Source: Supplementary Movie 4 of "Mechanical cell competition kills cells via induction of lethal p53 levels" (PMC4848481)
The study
The authors co-culture wild-type MDCK (dog kidney epithelial) cells with MDCK cells in which tetracycline-inducible shRNA silences the polarity gene scribble (scribKD), and ask how the two populations affect each other.

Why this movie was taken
Cells were plated at low density, so that separate clones could be watched before and after they first touch. Single panel: transmitted-light image with GFP overlaid. Green nuclei belong to scribKD cells (nuclear GFP); wild-type cells are unlabelled and seen only in transmitted light. The authors added two asterisks, absent from the first frame: magenta marks the initial point of contact between the two populations, black marks one end of the wild-type clone. The printed clock runs from 00:00 to 24:00 (read as hours:minutes; 145 frames, so about 10 min apart). Live imaging used a 10x air objective. No scale bar is visible in the first or last frame.

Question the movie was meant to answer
How do wild-type and scribKD clones behave, in position and shape, before and after they come into contact?

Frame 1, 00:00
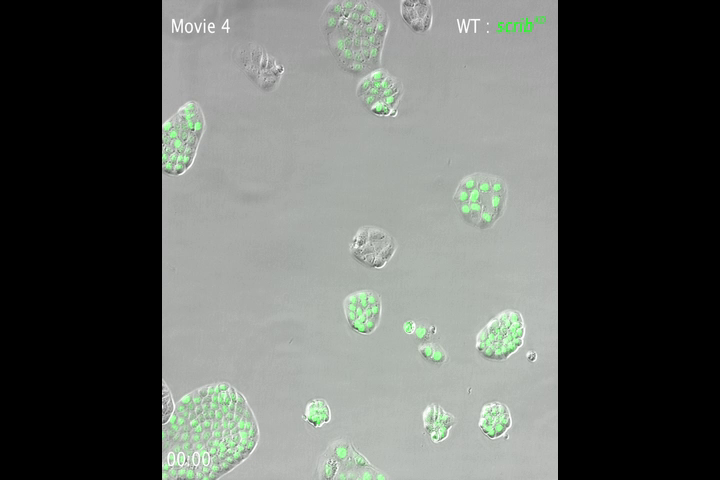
MDCK kidney cells divide and stay attached through cadherin junctions, so at low density each founder tends to grow into a cohesive island. Cells at an island's free edge can extend lamellipodia and crawl, while their junctions transmit pulling and crowding forces to the cells behind. Scribble is a scaffold protein of the basolateral domain that helps set apical-basal polarity and, in other work, also supports junctions and directed migration. Nuclear GFP marks the scribKD lineage; it does not measure how much Scribble remains. The experiment asks whether meeting wild-type neighbours changes how these clones move and pack, beyond what each does alone.

Most clones are still separate, with bare substrate between them, so their present shapes largely give the pre-contact baseline. ScribKD islands vary widely: some are spread, with well-spaced nuclei, while others are compact with crowded nuclei and bright, thick-looking borders. Silencing alone therefore does not impose one density here. The central unlabelled wild-type clone sits just above a small scribKD clone across a narrow gap, a likely future encounter. At the lower left edge, a wild-type clone already appears to abut the large scribKD island. A rounded GFP-positive cell among the few loose cells could be dividing, poorly attached or dying.

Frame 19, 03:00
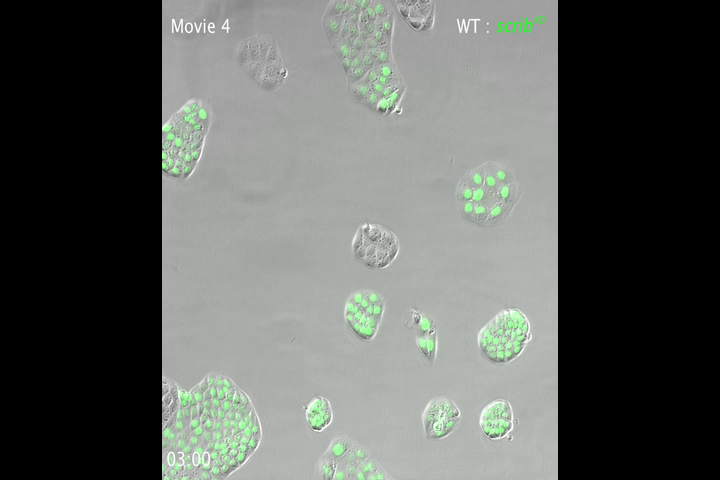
The clones are still mostly behaving on their own, and scribKD cells can clearly spread and join one another. The two touching scribKD clones at the top merge into one continuous sheet as the smaller, thick-edged clone flattens against its neighbour, probably by extending lamellipodia and forming new cadherin junctions. The well-spaced scribKD clone on the right widens through a thin margin, and the upper-left wild-type clone flattens too, so spreading is not specific to either genotype.

The rounded GFP-positive cell loses its nuclear signal between about 01:00 and 01:30 and leaves a pale remnant. That favours death with membrane rupture over division, and it happened away from any visible wild-type neighbour. Nearby loose scribKD cells draw into an elongated chain.

The central wild-type clone rearranges internally but has not crossed the gap to the scribKD clone below. At lower left, the wild-type–scribKD contact persists with a notch at its outer end; its cropped view does not show who is pushing whom.

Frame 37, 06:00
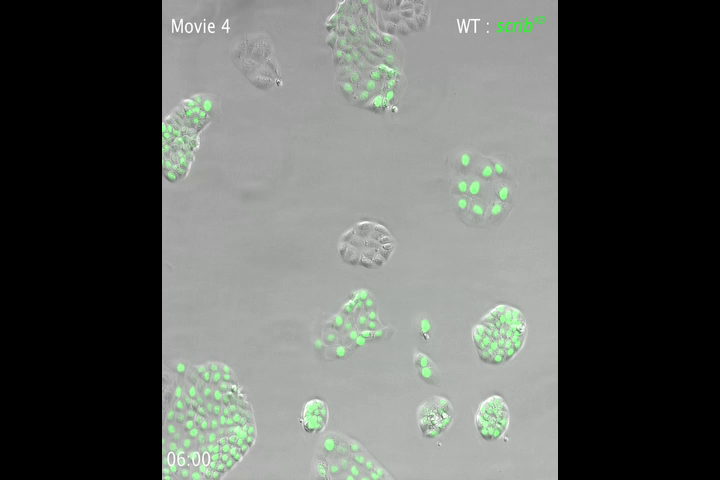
The first clear new encounter forms in this interval. At the top, the wild-type clone flattens, widens and meets the flank of the scribKD sheet by about 05:00. By 06:00 the two share a border that indents the scribKD side. The sheet's far margin thickens too, but because a cell there is dividing: its nuclear GFP spreads through the cell at about 05:30, the cell shortens, and two bright lobes appear by 06:00. A brightly labelled cell inside the sheet enters division at 05:40. Other divisions occurred at the far margin as contact formed, so these thick edges report mitotic rounding, not compression passed across the sheet, which has not clearly moved as a whole.

Contact is not needed for scribKD cells to become motile. The central scribKD clone stays compact until about 04:00, then quickly sends out thin lamellae at its lower corners and spreads away from the wild-type clone, still across bare substrate. The left scribKD clone extends a thin-fronted tip toward the upper-left wild-type clone, and the loose chain splits into one cell and a pair. Meanwhile the central wild-type clone broadens with its cells ringed around a flatter middle, remaining cohesive.

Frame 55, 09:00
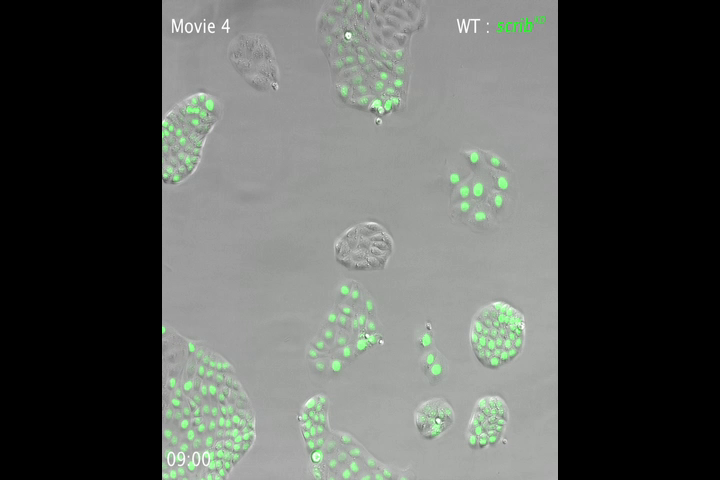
The central scribKD clone now drives the approach toward the wild-type clone. From about 07:00 it sends a thin lamella upward from its tip and its nuclei follow, so by 09:00 only a narrow strip of bare substrate separates the two. The wild-type clone contributes less, with its facing edge flattening and gaining corners. The scribKD clone's lower-right protrusion retracts into a crowded, debris-bearing cluster, so its spreading is reversible.

ScribKD cells still join their own kind, and one probably dies at the join. The small compact clone near the bottom meets the larger sheet at about 07:00-07:30, just where a cell with an unusually large nucleus abruptly blebs at about 07:20. That cell shrinks into a bright rounded body that never divides or re-spreads through 09:00, which favours death over mitosis. The two clones then stretch into continuity, probably through new junctions.

At the top, the wild-type clone extends farther along the shared border while the scribKD sheet flattens and widens, so after about four hours of contact the sheet has not clearly retreated. A GFP-positive cell inside the sheet rounds up at about 06:50 and persists as a bright body, probably dying about two hours after contact but not at the border itself.

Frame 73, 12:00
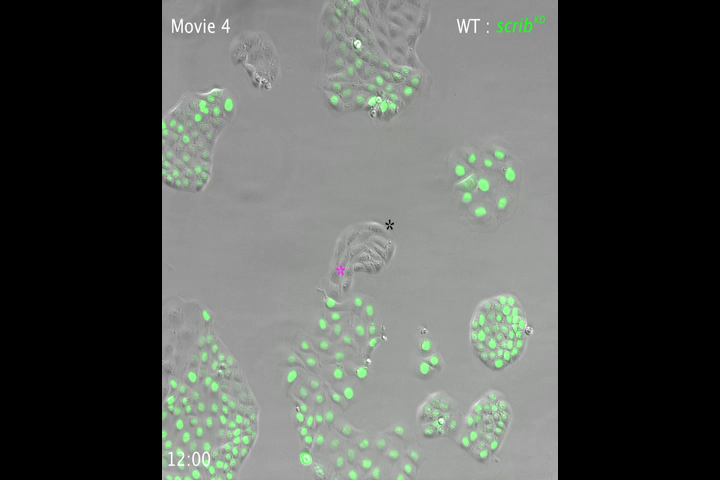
The central scribKD clone makes first contact by about 10:00-10:30, reaching the wild-type clone with its own protrusion; the direction of advance then reverses. Wild-type cells elongate toward the contact and push a narrow cohesive arm past the magenta asterisk, while the leading scribKD nuclei shift back by about one nuclear diameter between 10:30 and 12:00. The wild-type far end stays near the black asterisk, so this clone is stretching more than translocating. Contact has probably polarised its motility, with cadherin junctions passing pull to the cells behind. A fine process beside the front scribKD cell at 12:00 could be a retraction fibre.

The scribKD retreat has another possible cause: at about the same time its rear fuses with the lower scribKD sheet, which may pull it away.

At the top and lower left, wild-type cells also extend farther along their scribKD borders. The isolated upper-left wild-type clone becomes crescent-shaped at about 11:40-12:00, but its dent forms where edge cells round up and appear to cleave. That is probably division, unlike the directed arm of the central clone. The right scribKD clone probably proliferates: it gains a nucleus, and GFP disperses through another cell, consistent with mitosis.

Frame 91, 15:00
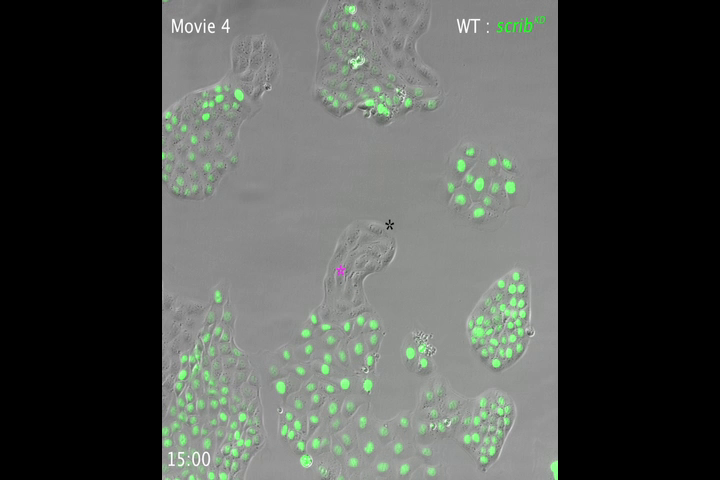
The central wild-type clone keeps advancing against the scribKD sheet, and its narrow arm becomes a broad front. Its far end still sits by the black asterisk, so the clone is lengthening rather than migrating whole. The leading scribKD cell divides against this front: it narrows, its nuclear GFP fills the cell at about 12:20, and two nuclei lie along the border by 12:50. Contact and retreat therefore do not stop a border cell from completing mitosis. The daughters join a row of nuclei lining a nearly straight border, which falls back by about two nuclear diameters over the interval. Behind it the scribKD nuclei stay well spaced and the sheet protrudes sideways, so the retreat probably involves active scribKD movement as well as wild-type pushing.

At the top, the wild-type cells also extend downward, and scribKD cells crowd between them and the far margin. At lower left, scribKD cells elongate along the border, but their tip also advances.

The left scribKD clone meets the upper-left wild-type clone at about 14:30, having spread toward it.

GFP-positive debris grows inside the top sheet. However, one cell of the isolated scribKD trio fragments at about 14:50, so death does not require wild-type contact.

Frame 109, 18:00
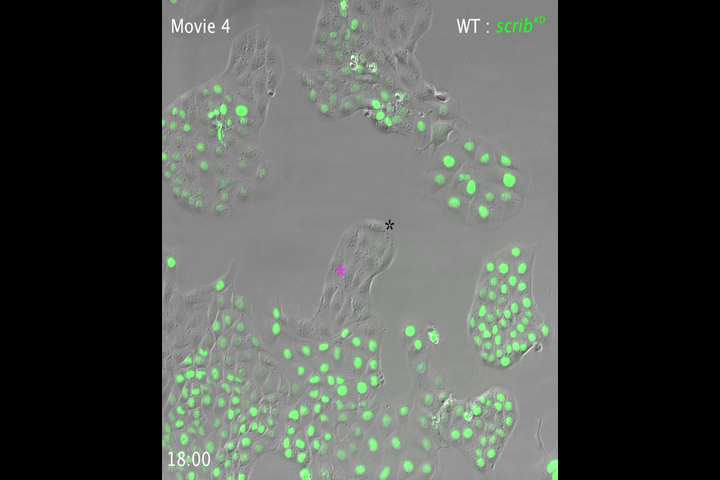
The central wild-type clone still advances at much the same pace, widening its foot along the scribKD border. Its cells stay aligned with the clone's long axis and a thin margin flares out on one side from about 16:00, while its far end holds beside the black asterisk, so it continues to lengthen. ScribKD nuclei ahead shift back by a further one to two nuclear diameters, and two corner cells are displaced sideways. Nuclei at the border are no denser than before, but those deeper in the sheet are closer together as it closes the gap with the lower-left scribKD sheet. Confinement, pushing and visible divisions could all contribute, so this supports a mechanical contribution without excluding active retreat.

In the upper-left pair, wild-type cells extend along the border while the brightest scribKD nuclei move inward. One of those scribKD cells condenses and breaks into bright fragments from about 17:20, leaving a GFP-positive streak at 18:00. It is probably dying, about three hours after contact.

ScribKD cells from the top sheet reach the right scribKD clone by about 17:30. The linking cell draws up into a spiky shape with GFP throughout at 18:00, which suggests mitosis, and the trio's survivors join the lower sheet. The compact right-hand clone, not touching wild-type cells, also spreads, so scribKD spreading still needs no contact.

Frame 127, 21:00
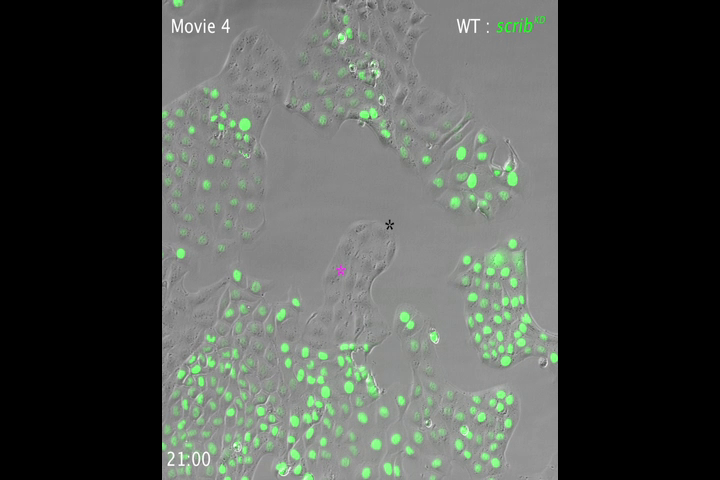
A burst of division reshapes one corner of the central scribKD border. Two cells just behind the front divide at about 19:00-19:30. Then the corner cell disperses its nuclear GFP at about 20:10 while still spread, and three neighbours along the free margin follow between about 20:30 and 21:00. As each rounds and pinches in two, the margin draws inward into a thick, contracted edge crowded with small nuclei. Mitotic rounding accounts for this abrupt pull-back better than retreat from wild-type cells or early death. Such clustering could be chance or a response of cells that had recently spread; the movie does not say which. The front itself shifts by less than one nuclear diameter over these three hours.

The wild-type far end thickens at about 19:10-20:10 because cells there round up and appear to divide, then flattens again beside the black asterisk, still anchored. The wild-type clone is therefore proliferating as well as stretching.

Two margin cells of the right scribKD clone likewise disperse GFP at 20:00-20:10, round up and split by about 20:40. The elongated cells squeezed along this clone's opposite flank by 21:00 carry faint nuclear GFP, so they are scribKD cells, with unlabelled wild-type cells behind them. Elsewhere, the left scribKD clone continues spreading downward, so contact does not force a whole clone to contract.

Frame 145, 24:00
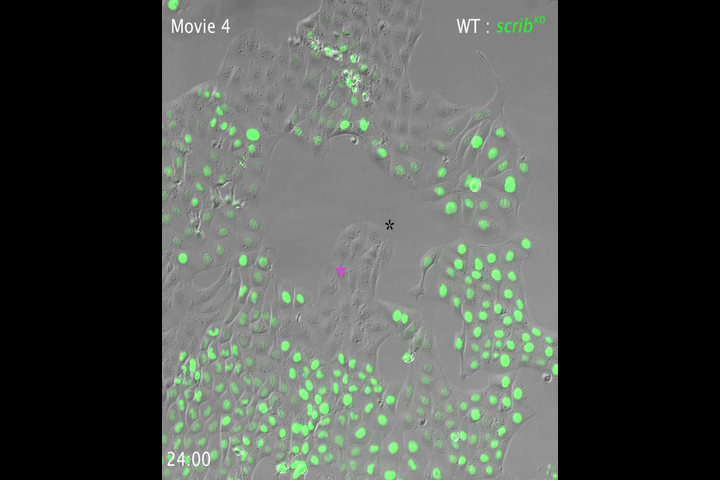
The scribKD corner re-spreads after its divisions. The last pair separates by about 21:30, the thick edge flattens by about 22:00, and the corner now holds about four more nuclei than before the burst. GFP disperses through another border cell at 22:30, probably in mitosis. With these extra cells behind it, the border still gives way slowly, its nuclei shifting back by one to two nuclear diameters. The wild-type far end narrows near the black asterisk, so the clone stays stretched.

The scribKD arm beside it meets the wild-type foot at about 21:20-21:40, bridging the bare strip. An arm cell then disperses its GFP at about 23:20, becomes narrow and spiky, and splits into two pale-nucleated cells by 23:50-24:00. Its contraction is a division, and the bright rounded body dragged with it is the remnant of the trio cell that fragmented hours earlier.

The compact clone, untouched by wild-type cells, thickens at one end as two cells divide at 21:00-21:40, then flattens. Several left scribKD cells contract in the last hour, some already as pairs, so most are probably mitotic too. In the right clone, a cell with a very large nucleus fragments at about 22:30 and rounds into a bright body, probably dead. The clearest contact-associated response remains the central wild-type elongation and scribKD retreat, while debris still accumulates in the top sheet.

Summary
MDCK islands grow by division, crawl at their free edges and pass force between cells, probably through cadherin junctions. From 00:00 to about 09:00, scribKD clones varied from compact to widely spread, and several spread or fused without touching wild-type cells. The central wild-type clone rearranged but stayed compact. A scribKD protrusion then crossed the gap and touched it at about 10:00-10:30. By 12:00 wild-type cells had elongated into an arm past the contact point, and the leading scribKD cells had moved back. The arm widened into a broad front by 15:00-18:00, while the clone's far end stayed near the black asterisk and narrowed late. By 24:00 the scribKD nuclei lining the border had fallen back about seven nuclear diameters, most of it before 18:00. Wild-type advance therefore came from the clone stretching and spreading, with some division visible at its far end. ScribKD nuclei became more crowded behind the border, mainly after 18:00, as neighbouring sheets merged and cells divided. Bursts of mitotic rounding briefly drew in scribKD margins, which then re-spread. Wild-type cells also extended along the top, upper-left and lower-left borders.

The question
Partly answered. Before contact, the central wild-type clone was compact with little net displacement (00:00, 06:00), whereas scribKD clones changed shape and moved. After contact, the wild-type clone elongated toward the scribKD cells, which gave ground beyond the magenta asterisk (12:00, 18:00, 24:00). This timing and direction support a contact-induced pursuit and retreat at this border. The movie does not separate active scribKD retreat from wild-type pushing, or from pull after scribKD sheets fused at about the same time. One clear encounter and variable responses elsewhere limit generality. This movie has no wild-type-only control, but in the authors' homotypic movie (Supplementary Movie 5) two wild-type populations met and sent out no comparable arm over about eight hours.

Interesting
GFP-positive debris builds up in the top scribKD sheet from about 06:50 to 24:00, beginning about two hours after wild-type cells reach its flank. Crowding may kill these cells, but death also occurred without wild-type contact (01:30, 14:50). Moderate confidence in local death, low in its cause. Test: a caspase reporter with density tracking, and confinement of scribKD cells alone.

ScribKD margins draw in abruptly and re-spread because neighbouring cells divide within minutes of each other (four at the central corner, 20:10-21:00; two each in the right and compact clones). High confidence in the divisions, low that their clustering is more than chance. It could reflect shared cell-cycle timing, or stretch releasing cells to divide. Test: a cell-cycle reporter with local stretch measurement, with and without wild-type neighbours.

A few scribKD cells have very large nuclei, and at least two of them appear to die (bottom sheet 07:20, right clone 22:30), neither at an obvious wild-type border. They could be polyploid after failed cytokinesis and short-lived, or simply flattened; bright GFP may exaggerate size. Low confidence. Test: DNA content measurement and lineage tracking, compared with uninduced cells.

